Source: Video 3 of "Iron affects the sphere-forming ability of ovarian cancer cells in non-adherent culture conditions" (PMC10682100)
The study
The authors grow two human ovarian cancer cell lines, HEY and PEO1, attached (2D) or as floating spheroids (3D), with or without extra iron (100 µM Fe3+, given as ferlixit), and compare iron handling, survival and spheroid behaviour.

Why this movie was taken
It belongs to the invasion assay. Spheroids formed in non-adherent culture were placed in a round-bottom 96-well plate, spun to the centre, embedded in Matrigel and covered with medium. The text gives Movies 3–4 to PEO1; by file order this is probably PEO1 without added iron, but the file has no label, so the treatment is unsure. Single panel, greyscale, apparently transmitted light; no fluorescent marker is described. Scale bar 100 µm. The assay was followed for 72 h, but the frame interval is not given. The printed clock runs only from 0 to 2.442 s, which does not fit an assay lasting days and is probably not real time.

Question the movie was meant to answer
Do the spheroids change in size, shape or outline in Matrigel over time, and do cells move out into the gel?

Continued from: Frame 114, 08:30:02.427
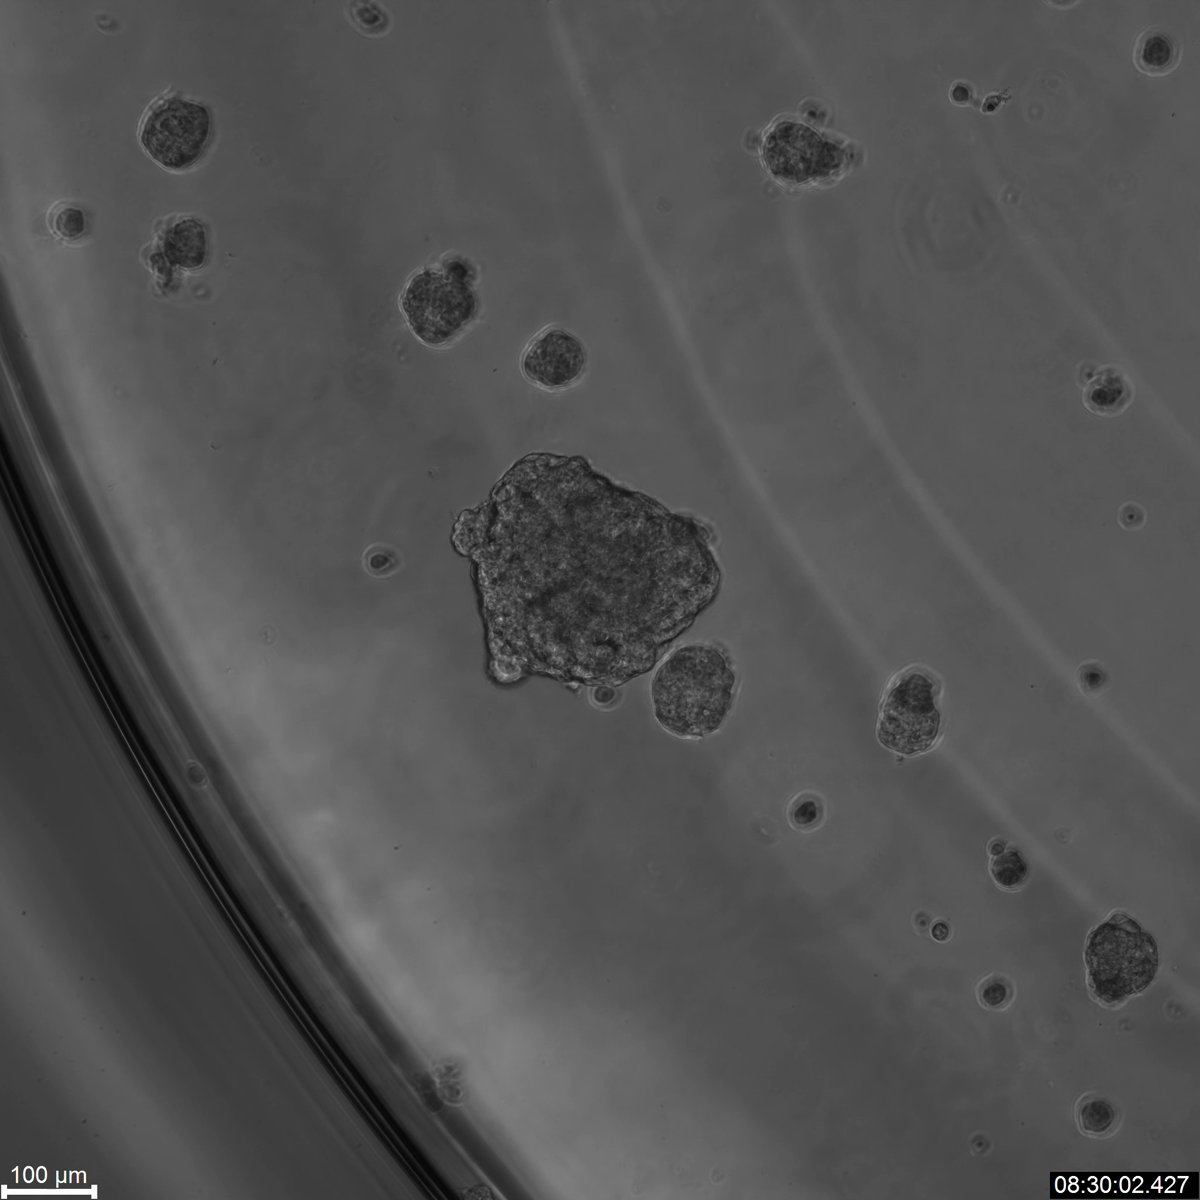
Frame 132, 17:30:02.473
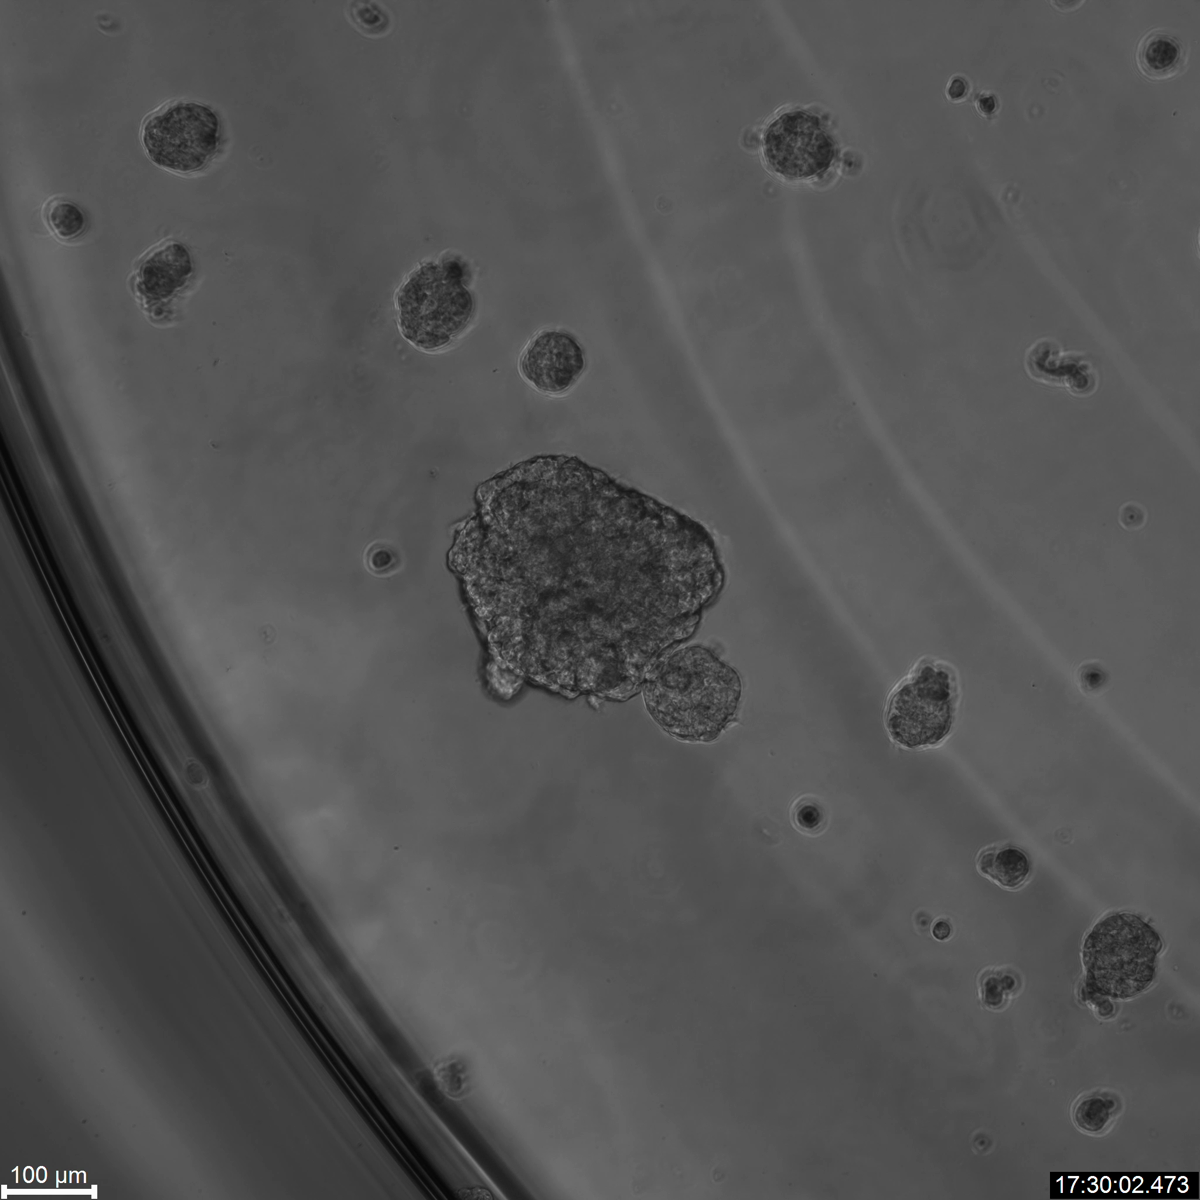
By 65.5 h the large spheroid is still enlarging as a cohesive sheet-edged mass, and it is now reaching its neighbours rather than sending cells into the gel. Its lower edge advances about 20 µm over the nearly stationary loose cell, which is partly covered by 13:00 and no longer distinguishable by 16:00. Capture is likely, though the cell could lie above or below. A short, ragged projection at that site may be rim probing or the cell's remnant. The adjoining cluster meets the rim from about 14:30 but keeps its own outline, so fusion, if it is starting, is far from complete. The upper wall-facing bud is absorbed into a broad rim, bringing the width near 300 µm, partly by filling in.

A small far cluster loosens, then by 14:30 stretches into a bent chain about 75 µm long, shifting toward the spheroid, probably through integrin traction. The cluster near the lower edge extrudes a lobe that persists, while the beaded one near the wall gathers most of its beads. The spiky single cell withdraws its spikes.

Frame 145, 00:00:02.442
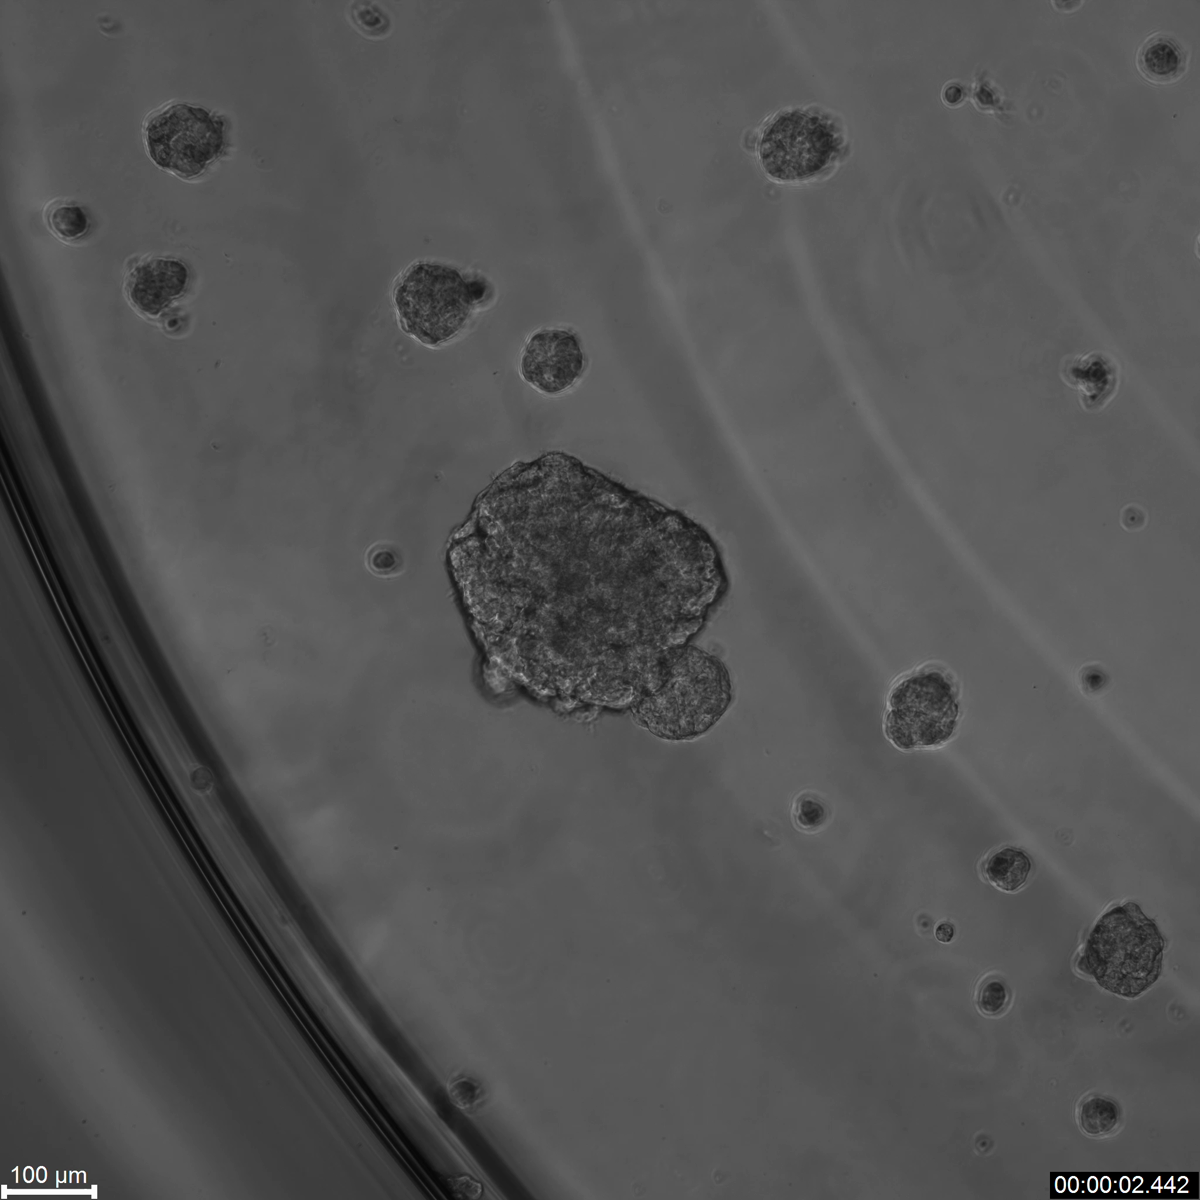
At 72 h, the end of the assay, the large spheroid is still a cohesive mass, enlarging and gathering neighbours, with no invasive strand in the gel. Its width stays near 300 µm while its lower rim advances roughly 10–15 µm as small rounded lobes with fine, short spikes, probably local matrix probing. The adjoining cluster sits about 10 µm closer and its near edge disappears into the rim. Fusion is probably starting, although overlap in depth could contribute and its outer outline remains distinct.

The bent chain contracts within an hour, then shifts about 30 µm away from the spheroid, so its earlier approach was not sustained attraction. Elsewhere, clusters absorb their lobes, including the one near the lower edge whose lobe I called persistent; cortical tension and cadherin adhesion probably drive this. In one cluster, a dark, rounded cell or lobe already at the margin comes to stand out at its side from about 21:00. Rotation, repositioning or early extrusion could do this, since it was not newly pushed out. Here, motility belongs mainly to small groups and single cells, while the large spheroid expands collectively.

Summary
Ovarian cancer cells in Matrigel balance cell-cell adhesion and cortical tension against protrusion and grip on the matrix. Here, cohesion won in the large spheroid. By 6.5 h its beaded rim had begun to seal, and several small clusters rounded up. By 27.5 h it had largely absorbed the satellite touching it. By the scale bar it widened from about 145 µm to 180 µm at 20.5 h, 245 µm at 47.5 h and 290 µm at 72 h. Growth, capture and spreading probably all contributed. Rim buds appeared around 20–27 h, but were mostly drawn back or filled in. By 65.5 h the advancing rim had probably covered a nearby cell, and by 72 h it overlapped the adjoining cluster.

Single cells and small groups were more mobile. One cell apparently left the spheroid's rim at 15 h, moved about 120 µm in two hours and then stayed put. One cluster became a spindle at 10.5–12.5 h, then retracted. A far chain stretched from about 32 h, left a cell behind, and collapsed from both ends by 41.5 h, some 120 µm from where it began. Cadherins, integrins and actomyosin probably drive this, but none was labelled.

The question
The movie answers partly. Size and outline clearly change: the spheroid's width doubles, and its beaded rim becomes more continuous yet stays uneven. Outward movement is minimal: no invasive strand forms in 72 h, and one small cell moves from the rim into the gel at 15–17 h. It is absent at 14:30 and touches the rim at 15:00, so it probably came from the spheroid, though one plane cannot exclude arrival from above or below. Other migrating groups, best shown by the far chain, began outside the spheroid. The assay can reveal invasion: in the study's Videos 1 and 2, probably the HEY line, spheroids send out radiating strands. In Video 4, probably the paired PEO1 movie, the spheroid again enlarges cohesively, from about 150 to 275 µm. With treatments unlabelled and one spheroid each, no iron effect can be read.

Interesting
1. Clusters without visible capture enlarge as much as the large spheroid: three go from about 40, 46 and 46 µm to 65, 79 and 88 µm. If they are spherical, their volume rises four- to sevenfold, much like the spheroid's, so proliferation could account for most of its enlargement, with capture adding little. I am moderately sure, since flattening or loosening remains possible. Nuclear reporters with volume imaging, EdU and division blockade would test it.

2. Small groups and one escaped cell migrate, while the large spheroid only expands. Migration may depend on group size, with more cell contacts restraining protrusion, or on local gel differences. The contrast is clear, but with one large spheroid the size dependence is tentative. Size-sorted spheroids in uniform gel, with integrin, myosin or cadherin perturbation, would test it.

3. The beaded satellite fuses by 27.5 h, but the smooth adjoining cluster, in contact from about 62.5 h, keeps its outer outline at 72 h. Sealed surfaces or intervening matrix may slow fusion; in eye-derived spheroids, too, surface tension alone did not predict fusion speed (PMC7387529). Confidence is low, because contact times differ. Differently labelled spheroids, paired before or after sealing and stained for laminin and cadherin, would test it.

